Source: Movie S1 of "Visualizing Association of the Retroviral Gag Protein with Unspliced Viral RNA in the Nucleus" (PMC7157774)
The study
The authors ask where in the cell the Gag protein of Rous sarcoma virus (RSV), a bird retrovirus, first meets the viral RNA that is packaged into new particles. They image fluorescently tagged Gag and viral RNA in QT6 quail fibroblasts.

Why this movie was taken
It is a live-cell time-lapse of wild-type Gag with viral RNA. Cells were transfected with Gag-CFP (red), an RSV proviral construct whose RNA carries 24 MS2 stem-loops, NES1-YFP-MS2-NLS (green; a coat protein that binds those loops, so unbound protein may also give green signal) and Sun1-mCherry (blue; inner nuclear envelope, with a thin grey/white outline drawn). The loops label both spliced and unspliced viral RNA. Single panel, one confocal slice, filtered and contrast-adjusted. A white circle marks the authors' region of interest. Frames were taken about every 2 s for about 10.5 min; this clip holds four time points, called 0 to 6 s in the caption, while the printed clock reads 0:02:08 to 0:02:11 in the first and last usable frames (mismatch unexplained). Scale bar 3 µm.

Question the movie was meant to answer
Where are the Gag and viral RNA signals relative to each other and to the nuclear envelope, and does this change over time?

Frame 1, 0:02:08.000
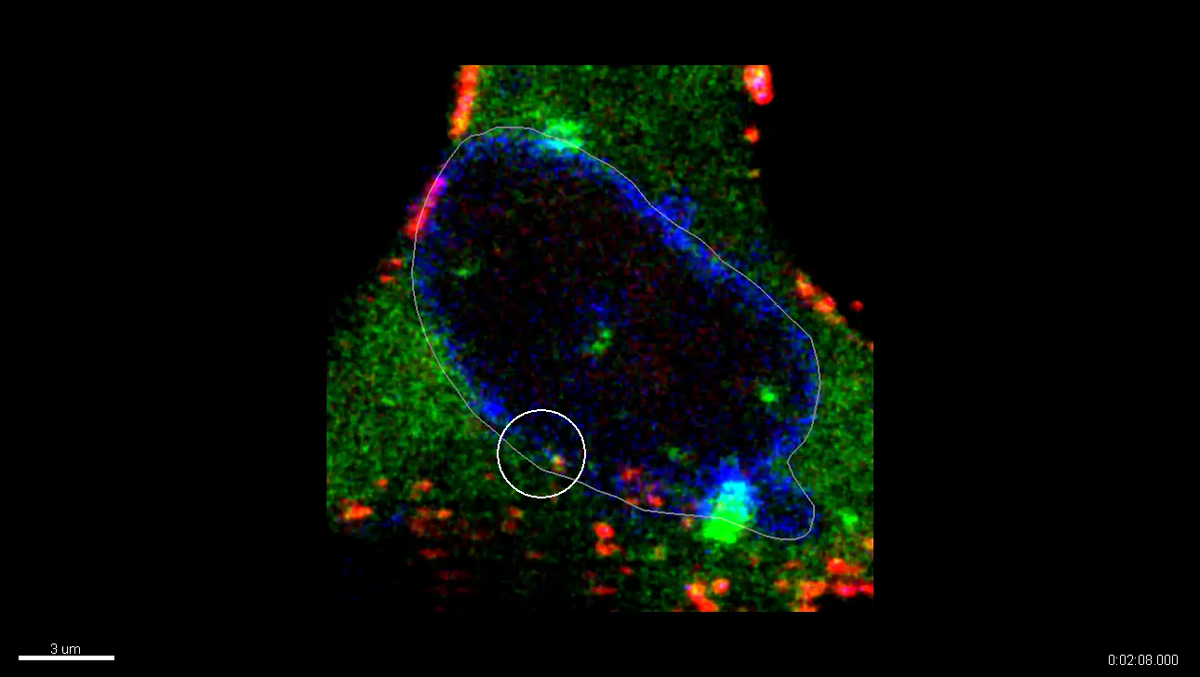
The viral RNA made in this quail fibroblast nucleus must leave through nuclear pores and be captured by Gag, which assembles particles at the plasma membrane. From other work, RSV Gag itself shuttles: import signals in its MA and NC domains bring it into the nucleus, and a p10 export signal returns it through CRM1. Its NC domain binds the packaging signal of unspliced RNA, so the partners could meet before export, and the movie tests where they lie relative to the Sun1-marked envelope.

Most Gag now sits in bright clusters along the cell edge and in the cytoplasm, consistent with assembly or trafficking, while only faint signal, close to background, fills the nucleus. The coat protein is diffuse in the cytoplasm, where much of it may be unbound, but it forms discrete nuclear foci that probably mark viral RNA, perhaps near transcription sites. Larger coat-protein accumulations overlap the Sun1 rim, without obvious Gag.

In the circled region, a small focus carries both Gag and RNA signal about 0.4 µm inside the drawn outline. Equally bright Gag foci farther along this border carry little coat-protein signal, so the overlap is probably not leakage from the Gag channel. The outline runs outside the Sun1 band on this side, by roughly 0.5 µm, so the focus lies within or on the outer flank of that weak band rather than clearly in the nuclear interior. This suggests a Gag–RNA complex at the envelope, but one optical slice cannot prove binding or separate the envelope's two faces.

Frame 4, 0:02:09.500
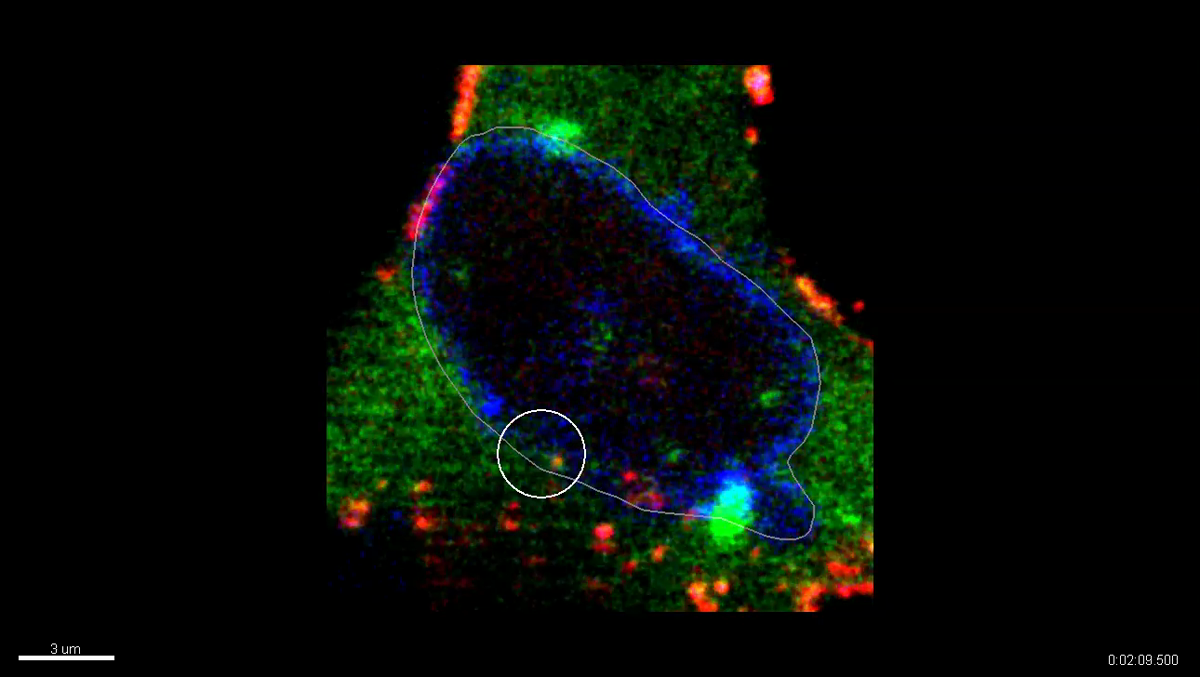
The circled Gag–RNA focus stays in place, still about 0.4 µm inside the drawn outline and within the weak Sun1 band, with its Gag and RNA signals in nearly the same proportion. Its displacement over one imaging interval (about 1 s on the clock, 2 s by the stated frame rate) is within measurement error. From other work, a freely diffusing nuclear ribonucleoprotein could often move several tenths of a micrometre in this time, so the persistence favours a complex that is confined, perhaps held at chromatin, lamina or a pore, over two particles passing by chance. Two time points cannot identify the tether. Reported contacts of messenger RNA particles with pores last from 12 ms to several seconds (PMC5501912), so a wait at the envelope before export is possible, but no crossing is seen.

Three of the four coat-protein foci deeper in the nucleus have dimmed by about 40%, while the fourth is unchanged and the cytoplasmic coat-protein level holds. They probably drifted out of the thin slice or fluctuated with noise, so this is not evidence of RNA loss. The neighbouring Gag foci along the border rearrange: the innermost stays bright, while those nearer the outline blur into a fainter patch. The cell-edge clusters persist.

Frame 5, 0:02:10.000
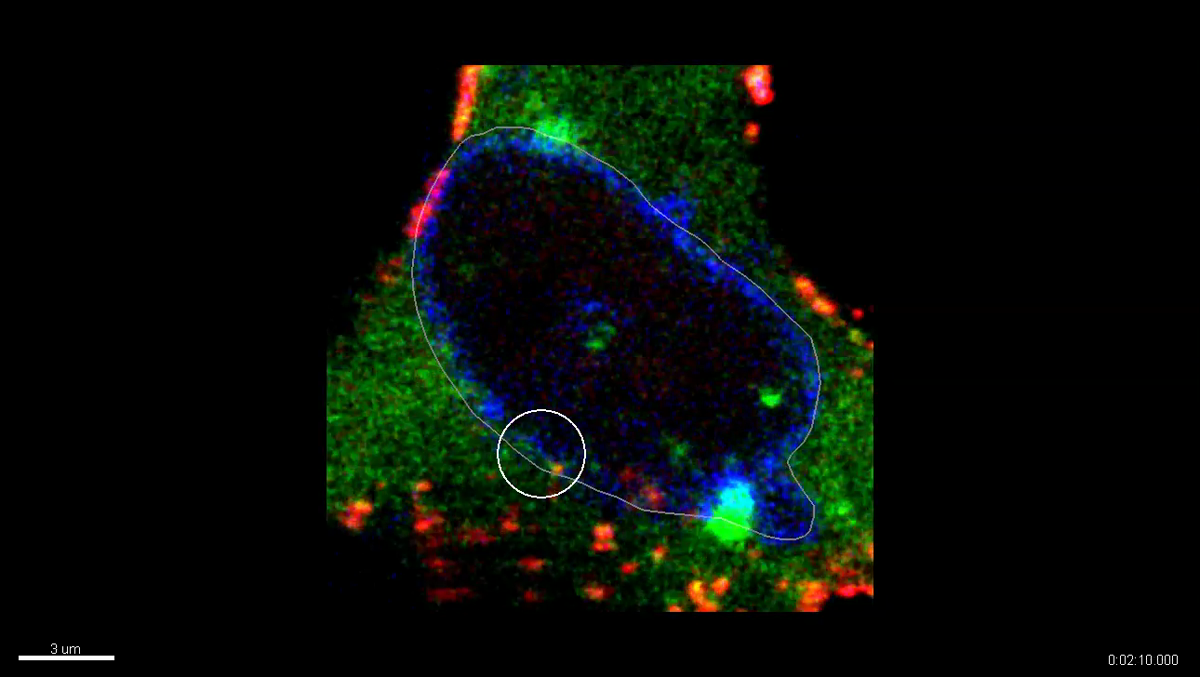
The circled Gag–RNA focus has moved outward and now touches the drawn envelope line, a shift of about 0.25 µm, while the large coat-protein accumulation on the rim and nearby cytoplasmic Gag clusters barely move. Cell drift is below 0.05 µm and the Sun1 band stays about where it was, so the complex has moved relative to the envelope, onto the outer side of the weak Sun1 band. Both signals shift together, which supports one complex carrying Gag and RNA, although the step is close to the optical resolution limit.

This weakens my earlier suggestion of a rigid tether: the complex is probably mobile within a small zone, and may be approaching or engaging a pore. A random jostle would look the same, no pore is marked, and passage to the cytoplasm is not shown. The faint Gag signal just outside the line was already there, so it is not newly exported material.

Two of the RNA-marking foci deeper in the nucleus have brightened again near their former positions, supporting focus or noise fluctuation rather than RNA loss. The one near the opposite flank of the nucleus keeps dimming, to under half its first level, probably by leaving the slice. The innermost border Gag focus has also faded by about half.

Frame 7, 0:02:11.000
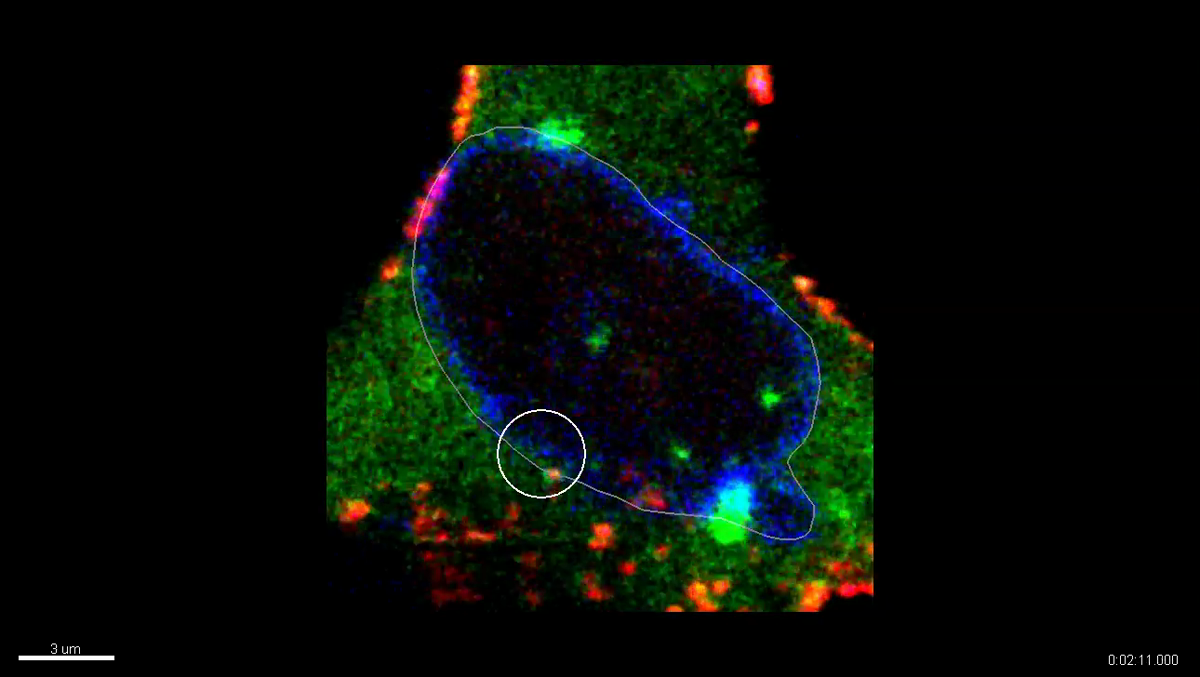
The circled Gag–RNA complex has continued outward and now straddles the drawn envelope line, with some coat-protein signal on its cytoplasmic side. It moved about another 0.2 µm in the same direction, and the Gag and RNA centres stayed within about 0.15 µm of each other. Cell drift is negligible and the Sun1 band has not followed, so the complex now lies roughly 0.5 µm outside the centre of that band, probably at the cytoplasmic edge of the envelope. The RNA overlap is less distinctive here, because diffuse cytoplasmic coat protein surrounds it.

Two successive outward steps make movement across the envelope zone more plausible than jostling in place, though a neighbouring border Gag focus also shifts by a similar amount, so a short random walk or local movement could still produce them. This would fit Gag accompanying viral RNA out of the nucleus. From other work, however, RSV Gag–RNA complexes can move to and fro along the nuclear edge before leaving (PMC12421996), and most messenger RNA contacts with pores do not end in export (PMC5501912). The movie marks neither pores nor CRM1, the line is hand-drawn, and clear release into the cytoplasm is not seen.

Three deeper RNA foci persist near their earlier positions, one now sharper, while the one near the opposite flank has almost vanished from the slice. The innermost border Gag focus stays dim, and the one nearer the outline has brightened.

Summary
Retroviral RNA is made in the nucleus and leaves through pores. From other work, RSV Gag also passes through the nucleus, using import signals and CRM1-dependent export, so it could bind its RNA before export. Here most Gag lies at the cell edge and in cytoplasmic clusters, while several coat-protein foci, probably viral RNA, lie deeper in the nucleus without clear Gag.

At clock 0:02:08.0 and 0:02:09.5, one Gag–RNA focus sits about 0.4 µm inside the drawn envelope. At 0:02:10.0 it touches the outline, and at 0:02:11.0 it straddles it, having moved about 0.4 µm with both signals together. Whole-cell drift is below 0.05 µm and does not explain this. The outline runs roughly 0.5 µm outside the weak Sun1 band here, so the complex probably went from the band to its cytoplasmic edge. It may be engaging or crossing a pore, but a neighbouring Gag focus shifts by a similar amount, so a short random walk is possible. Three deeper foci flicker near fixed positions and a fourth fades almost to background, probably from focus or noise. The outward movement spans two imaging intervals: about 0.2 µm/s by the clock, or 0.1 µm/s by the caption. The caption is probably right, because the next clip of this cell starts 58 s later by caption but 29 s later by clock.

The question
The movie answers this partly. Gag and RNA signals overlap in one focus in all four time points, beyond the local coat-protein background in the first three, less distinctively in the last. It lies inside the outline at 0:02:08.0 and 0:02:09.5, at it by 0:02:10.0, and across it at 0:02:11.0. The relation to the envelope therefore changes, while the overlap persists. This supports Gag and viral RNA being together at the nuclear edge and moving outward as one complex. It does not show where they first met, direct binding, pore passage or release into the cytoplasm. Sun1 is weak there, the outline is drawn and does not change between frames, the steps approach optical resolution, and the label cannot separate spliced from unspliced RNA. A later clip of the same cell shows a Gag–RNA focus passing from this outline to its cytoplasmic side, but whether it is the same complex is unknown.

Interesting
First, three deeper RNA-marking foci stay near the same places without clear Gag, and foci at similar places appear in the later clip. They could be transcription sites, with Gag joining elsewhere, briefly, or below detection; in other work Gag only visits RSV transcription sites transiently (PMC12421996). I am moderately sure of the pattern and unsure of the cause. Intron-probe FISH with Gag staining, plus transcription inhibition, would test this.

Second, a large coat-protein accumulation overlaps Sun1 beside a nuclear lobe and extends to the cytoplasmic side, without obvious Gag, in every frame. It could be RNA held up at the envelope or aggregated coat protein. Its presence is clear, its nature is not. FISH against viral RNA, and imaging the coat protein without loop-bearing RNA, would distinguish these.

Third, a faint Sun1 patch lies inside the nucleus beside the central RNA focus, clearest in the first three time points. It might be an envelope infolding that brings pores near the RNA, but noise is possible and my confidence is low. Z-stacks with lamin and nucleoporin markers would test it.

